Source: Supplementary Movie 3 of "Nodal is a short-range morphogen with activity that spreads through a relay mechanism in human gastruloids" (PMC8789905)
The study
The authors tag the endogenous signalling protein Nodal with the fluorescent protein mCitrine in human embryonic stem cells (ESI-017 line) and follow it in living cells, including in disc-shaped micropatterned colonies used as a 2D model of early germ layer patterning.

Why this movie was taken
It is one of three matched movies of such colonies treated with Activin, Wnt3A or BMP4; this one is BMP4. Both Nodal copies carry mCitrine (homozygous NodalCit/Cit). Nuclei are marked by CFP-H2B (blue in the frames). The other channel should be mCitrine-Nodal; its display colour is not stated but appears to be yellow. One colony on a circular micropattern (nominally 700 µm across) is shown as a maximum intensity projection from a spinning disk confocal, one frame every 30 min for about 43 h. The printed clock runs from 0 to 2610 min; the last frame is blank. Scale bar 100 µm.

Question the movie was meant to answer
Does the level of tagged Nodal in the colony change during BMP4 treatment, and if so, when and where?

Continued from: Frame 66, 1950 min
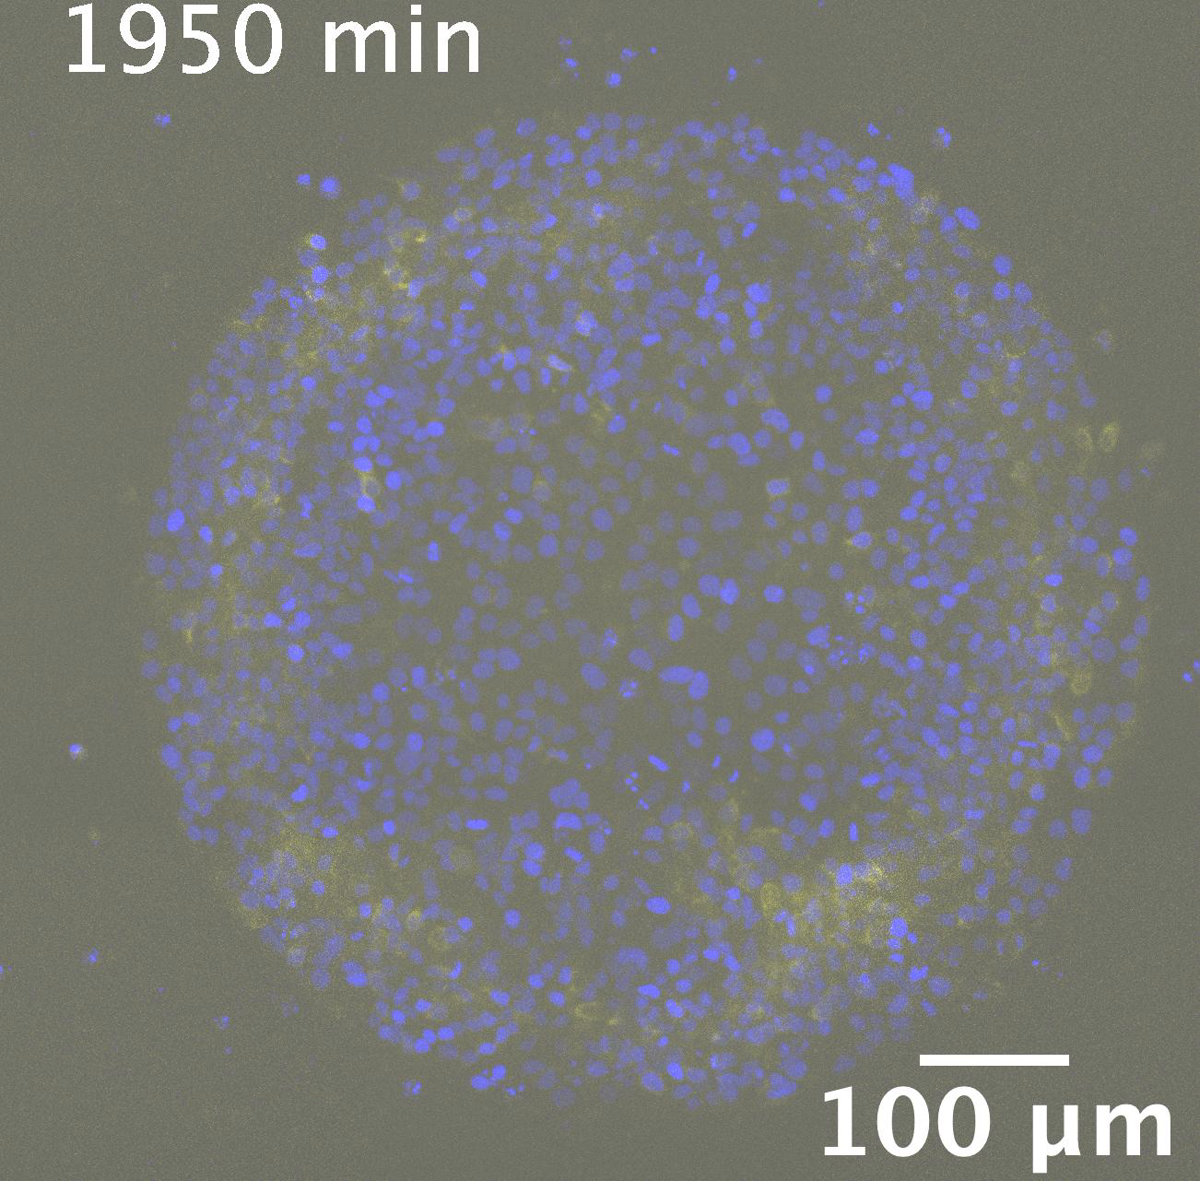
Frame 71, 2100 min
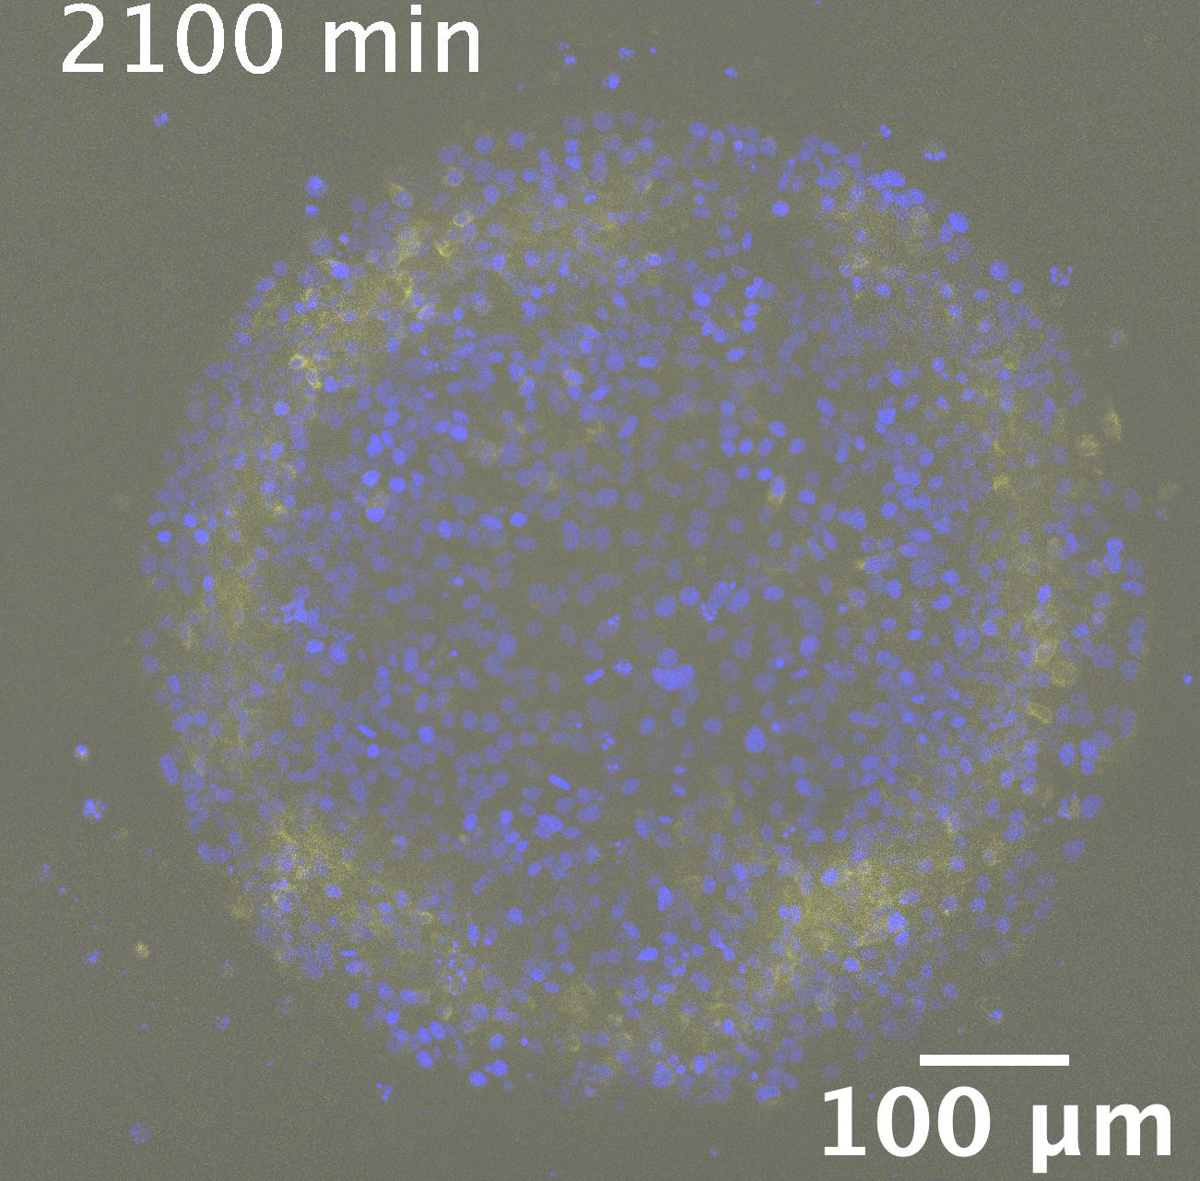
The outer zone is knitting its separate Nodal-producing patches into a nearly complete ring by 35 h, mostly by filling gaps rather than by pushing inward. mCitrine-Nodal builds gradually along the left and right flanks and in the upper-right sector, and cell outlines sharpen at the upper left; the ring's mean signal grows by about a quarter. The lower-right island gains less than these sectors, so later starters are catching up. Such convergence supports a shared radial cue, probably BMP-induced Wnt, with differing local delays.

The inner border barely moves over these 2.5 h. Inside it, the centre keeps a weak, slowly fading signal. Several interior cells remain faintly positive, mainly at the upper left, and one right of centre is brighter; it holds its signal throughout, and no patch grows around it. Nodal from single cells is thus apparently not enough to start a lasting local response here; the dose may be too low, Lefty may block it, or central cells may lack Wnt input. An inward wave of Nodal signalling activity, reported in other BMP4-treated colonies [PMC6814242], is not evident as a wave of visible Nodal production here, though this tag reports the ligand and not the response.

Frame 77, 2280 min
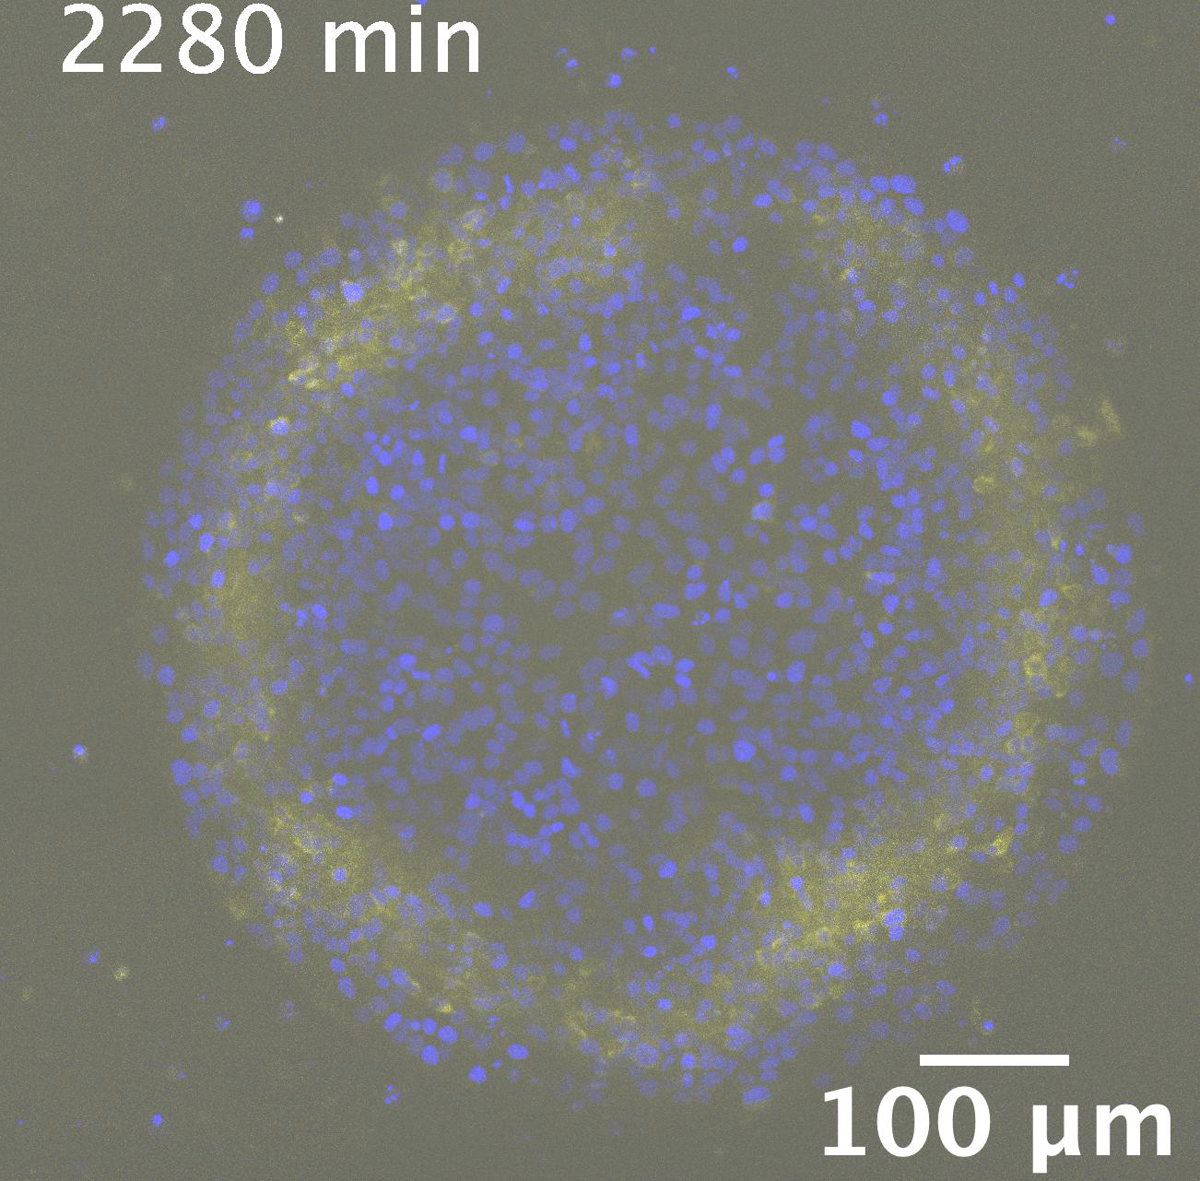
The outer zone now holds an almost closed ring of Nodal-producing cells at 38 h, and it is still brightening: its mean mCitrine-Nodal grows by about 30% in 3 h. The upper-left, right and left flanks strengthen, bridges form along the lower margin, and the lower-right island, which had slowed, rises again by about 40%, so no early sector has reached a ceiling. The main gap, near the upper right, coincides with sparse nuclei; fewer producers, weaker autoactivation or different BMP or Wnt input could explain it.

The inner border creeps inward by roughly 8 µm on average, and the nuclei there move inward by about as much. Cells drifting toward the centre probably carry the border with them, rather than an induction wave recruiting new cells. The centre's nuclei, which had thinned, pack closer again while its weak mCitrine keeps fading.

The positive cell right of centre becomes more compact from about 2250 min, and its brightest spot dims by a third, but its total signal hardly falls, so it remains a producer or holder of Nodal without a growing patch around it.

Near the centre, an oversized nucleus condenses into a four-lobed chromatin mass by 2220 min and separates into several bodies by 2250, probably a multipolar mitosis of a polyploid cell.

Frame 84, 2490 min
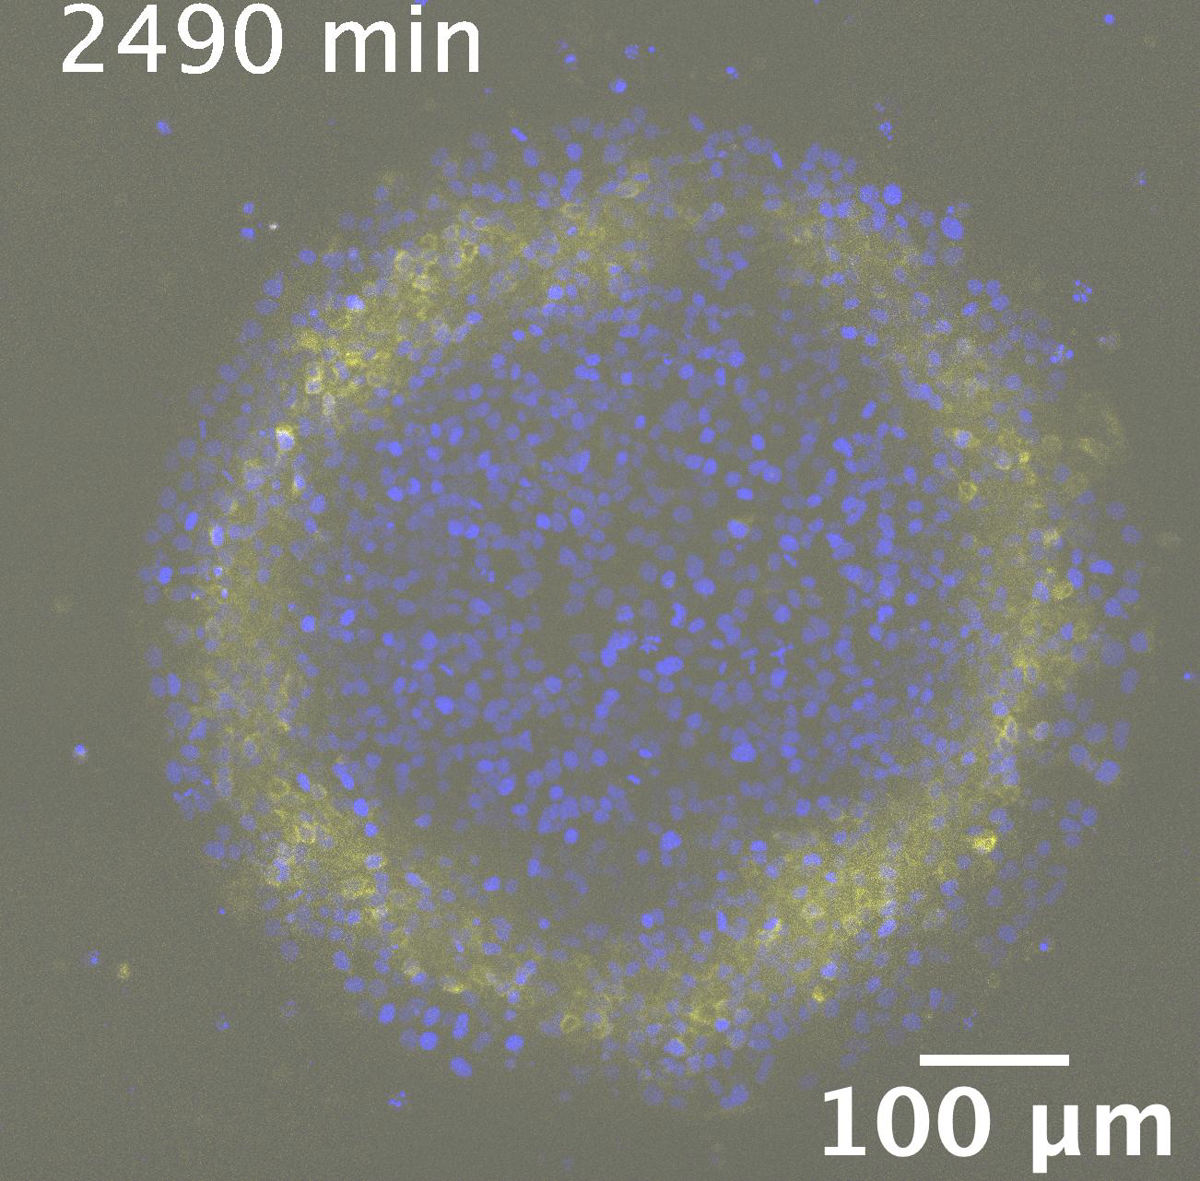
The outer zone keeps deepening its ring of Nodal production at 41.5 h. mCitrine-Nodal rises in every sector, by nearly 30% on average over 3.5 h and at the same pace as before, and more cells are outlined or have signal around their CFP-H2B nuclei, as if each holds more protein in its secretory pathway or at its surface. Nodal autoactivation could sustain this, though slower secretion or turnover would look similar. The upper-right gap fills too but remains the weakest sector.

The inner border moves in slowly, by about 10 µm, while the nuclei around it move in by 10–14 µm. The ring therefore seems carried by the contracting or inward-flowing sheet, and strong producers still do not visibly recruit the central cells beside them. Lefty, missing Wnt input or short-range Nodal could each set that limit. Central nuclei crowd further as cells arrive or divide, and the centre's weak mCitrine continues to fall.

The isolated cell right of centre fades gradually but still carries weak signal beside its nucleus. Near the centre, a rosette of small chromatin bodies, present since at least 2250 min, persists without dividing, suggesting failed mitosis or death.

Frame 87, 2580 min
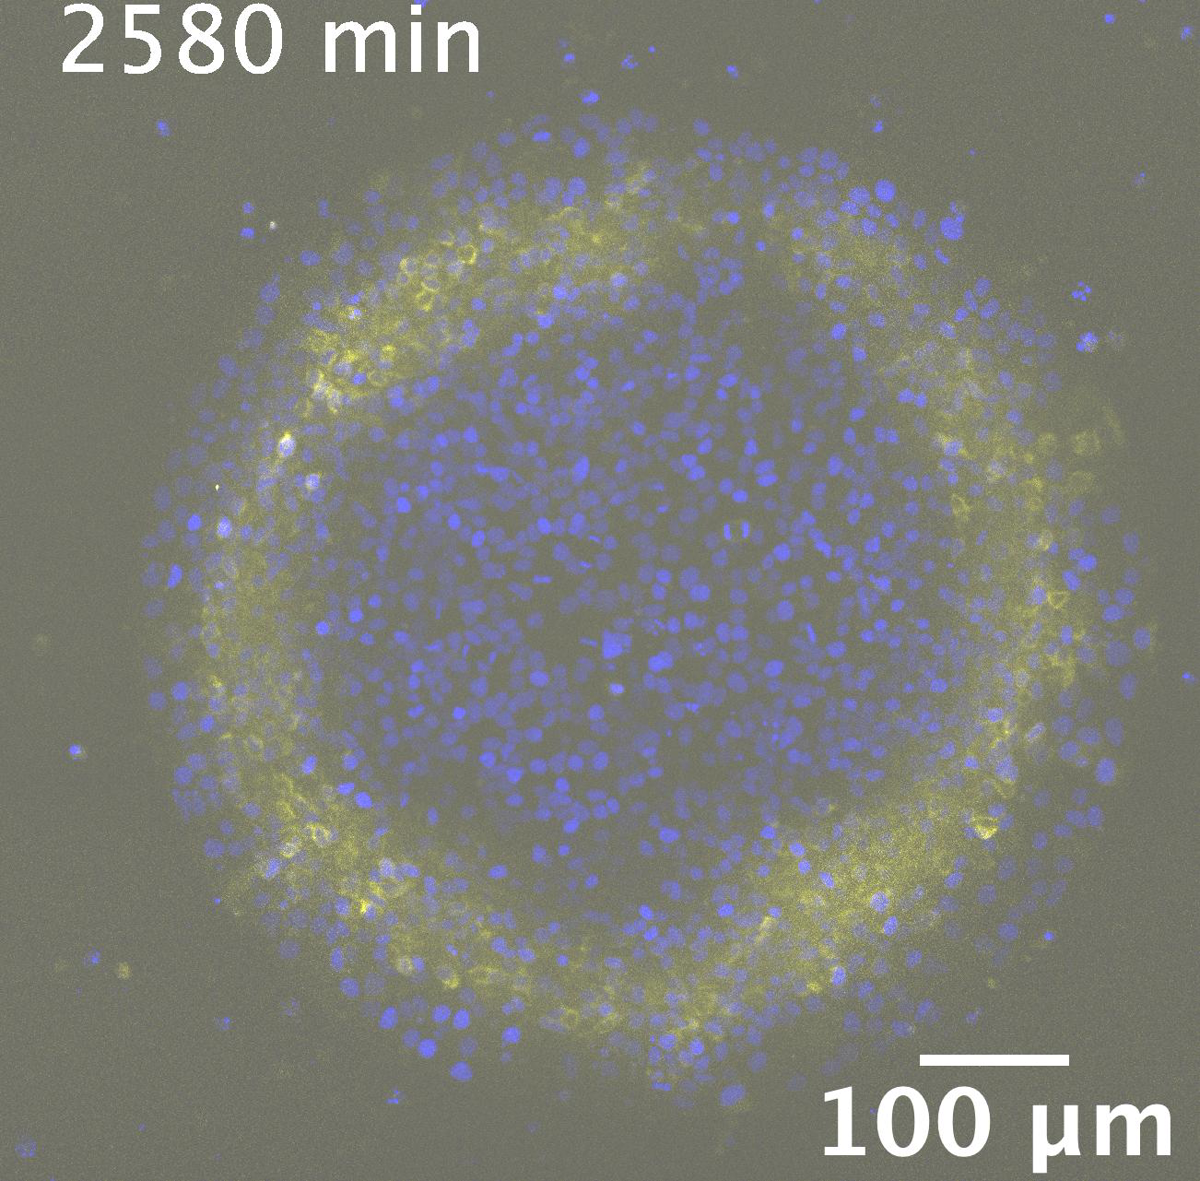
The outer zone is still adding Nodal at 43 h: its mean mCitrine-Nodal climbs by about 10% in 90 min, at the same hourly rate as during the previous several hours, so production still outpaces loss. Most sectors rise; only the lower-right island, the earliest, holds steady. The gap near the upper right narrows further. The inner border comes in by another 5 µm or so, again about as far as the nuclei move, so drift of the sheet is enough to explain it. Central nuclei are now packed at least as densely as those of the outer zone, yet stay nearly without signal, so crowding alone does not switch on visible Nodal.

The isolated positive cell right of centre is viable and cycling: its chromatin condenses into a bar by 2550 min and separates into two parallel sets by 2580, with weak mCitrine around them and no positive patch beside it. The nearby chromatin rosette fades, favouring death over recovery, and a compact nucleus below it gains a weak mCitrine spot, perhaps autofluorescence from a dying cell.

Overall, this BMP4-treated colony raises Nodal late: weakly everywhere from about 18–20 h, then selectively in the outer zone from about 28 h, as a broken ring by 32 h. That timing and final position fit a BMP–Wnt–Nodal relay, but these labels do not show BMP or Wnt activity directly.

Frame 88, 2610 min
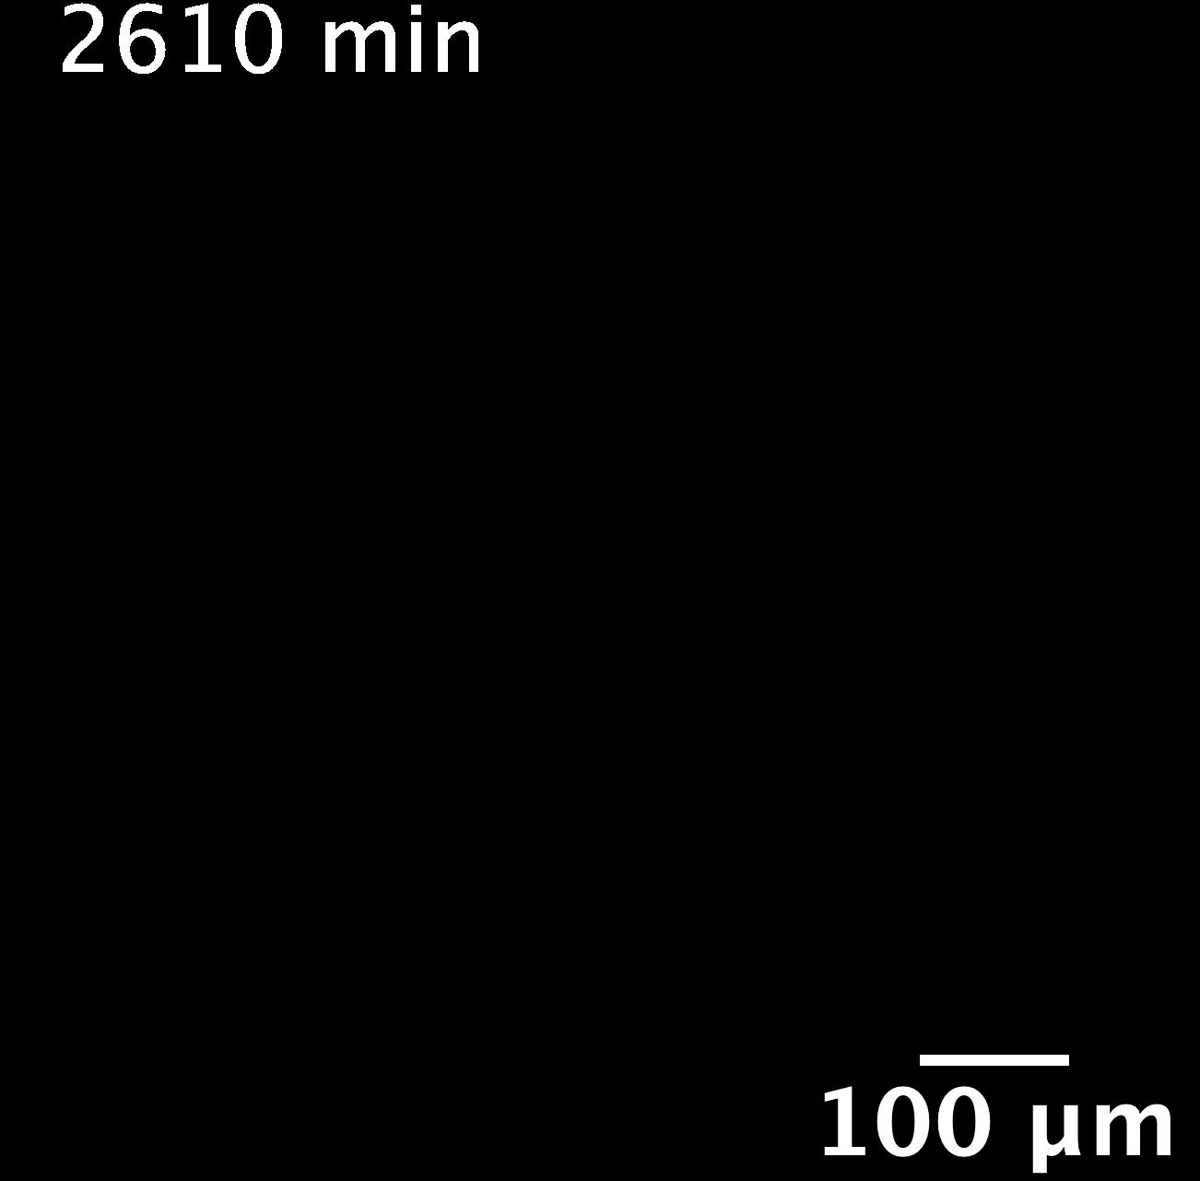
The colony's state at 43.5 h is unknown, because the final frame holds no image: CFP-H2B, mCitrine-Nodal and even the background haze vanish together, which is missing data rather than cell death or Nodal loss. The last biological evidence therefore remains 2580 min, when the outer zone held a nearly closed and still brightening ring of Nodal-producing cells, with a weak sector near the upper right, dimmer outermost cells and a centre that had lost much of its earlier weak signal.

The movie thus answers its question up to 43 h: under BMP4, tagged Nodal rises from undetectable to a weak, colony-wide signal, then falls back in the centre while separate outer sectors strengthen and join into a ring set inside the margin. It cannot show what follows: when the ring reaches a ceiling, whether it declines as Lefty accumulates, or whether its slow inward creep, which matches the drift of the cells, ever becomes a true wave of induction. The fate of the central cell last seen separating its chromatin also stays open.

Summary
This colony of human pluripotent cells models the epiblast on an adhesive disc. From other work, BMP4 first acts throughout such colonies, then becomes restricted to the margin within about 12 h [PMC6814242]; it induces Wnt, which switches on Nodal, and Nodal amplifies itself and induces its inhibitor Lefty. The movie reports only the Nodal end of this relay.

For about 18 h the cells show no convincing mCitrine-Nodal, although they divide, some die, and the sheet's edge retracts unevenly (to about 9 h) and then re-spreads (by about 16–18 h). Nuclei crowd the outer zone from about 16 h. A weak mCitrine rise then begins across the whole colony, centre included, with scattered brighter cells that are viable, because they divide with their signal. At about 28 h the centre stops rising and slowly fades, while the outer zone keeps climbing from local islands to a broken ring (32.5 h) and a nearly closed one (38–43 h). The ring is still brightening steadily at the end. Its inner border creeps in by about 20 µm over the last 8 h, no further than the nuclei themselves move.

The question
Yes: tagged Nodal rises during BMP4 treatment. It is at most a trace up to about 1080 min, rises weakly everywhere from about 1080–1200 min, peaks in the centre near 1680 min and loses about 40% of that by 2580 min. The outer zone overtakes the centre at about 1680 min and more than doubles again between 1950 and 2580 min, without a plateau. The ring lies roughly 50–100 µm inside the margin; the outermost cells are dimmer.

In the matched Activin and Wnt3A colonies, tagged Nodal rises across the disc by about 4–6 h, so the response to BMP4 is some 14 h later, as expected if it needs intermediate steps. The movie answers clearly for the ring, only partly for exact onset, because early dim signal overlaps with possible autofluorescence. It shows one colony, cannot reveal low basal or dilute secreted Nodal, and ends without data at 2610 min.

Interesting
First, the ring is carved from a broader weak response: all zones rise together, then only the outer one is amplified. Its inner border advances only as fast as cells drift inward, and central producers start no growing patches. Lefty, missing Wnt input or short-range Nodal could limit spread. I am fairly sure of the pattern, not the cause. Knocking out LEFTY1/2, or activating Wnt centrally, while tracking cells across the border, would test this.

Second, the strongest early Nodal island forms just inside the lower-right flank, which had earlier retracted and refilled. Mechanics or density could bias timing there, but this is one coincidence, and the Activin and Wnt3A colonies also retract and refill, so retraction is not specific to BMP4. Confidence is low. Comparing many colonies, with adhesion or contractility altered locally and a Wnt reporter added, would test it.

Third, some oversized or double nuclei enter apparent multipolar mitoses (around 780–840 and 2190–2250 min), suggesting polyploidy. Confidence is moderate, given 30 min sampling. Faster imaging with tubulin and centrosome markers, plus karyotyping and unilluminated controls, would separate line instability from imaging stress.

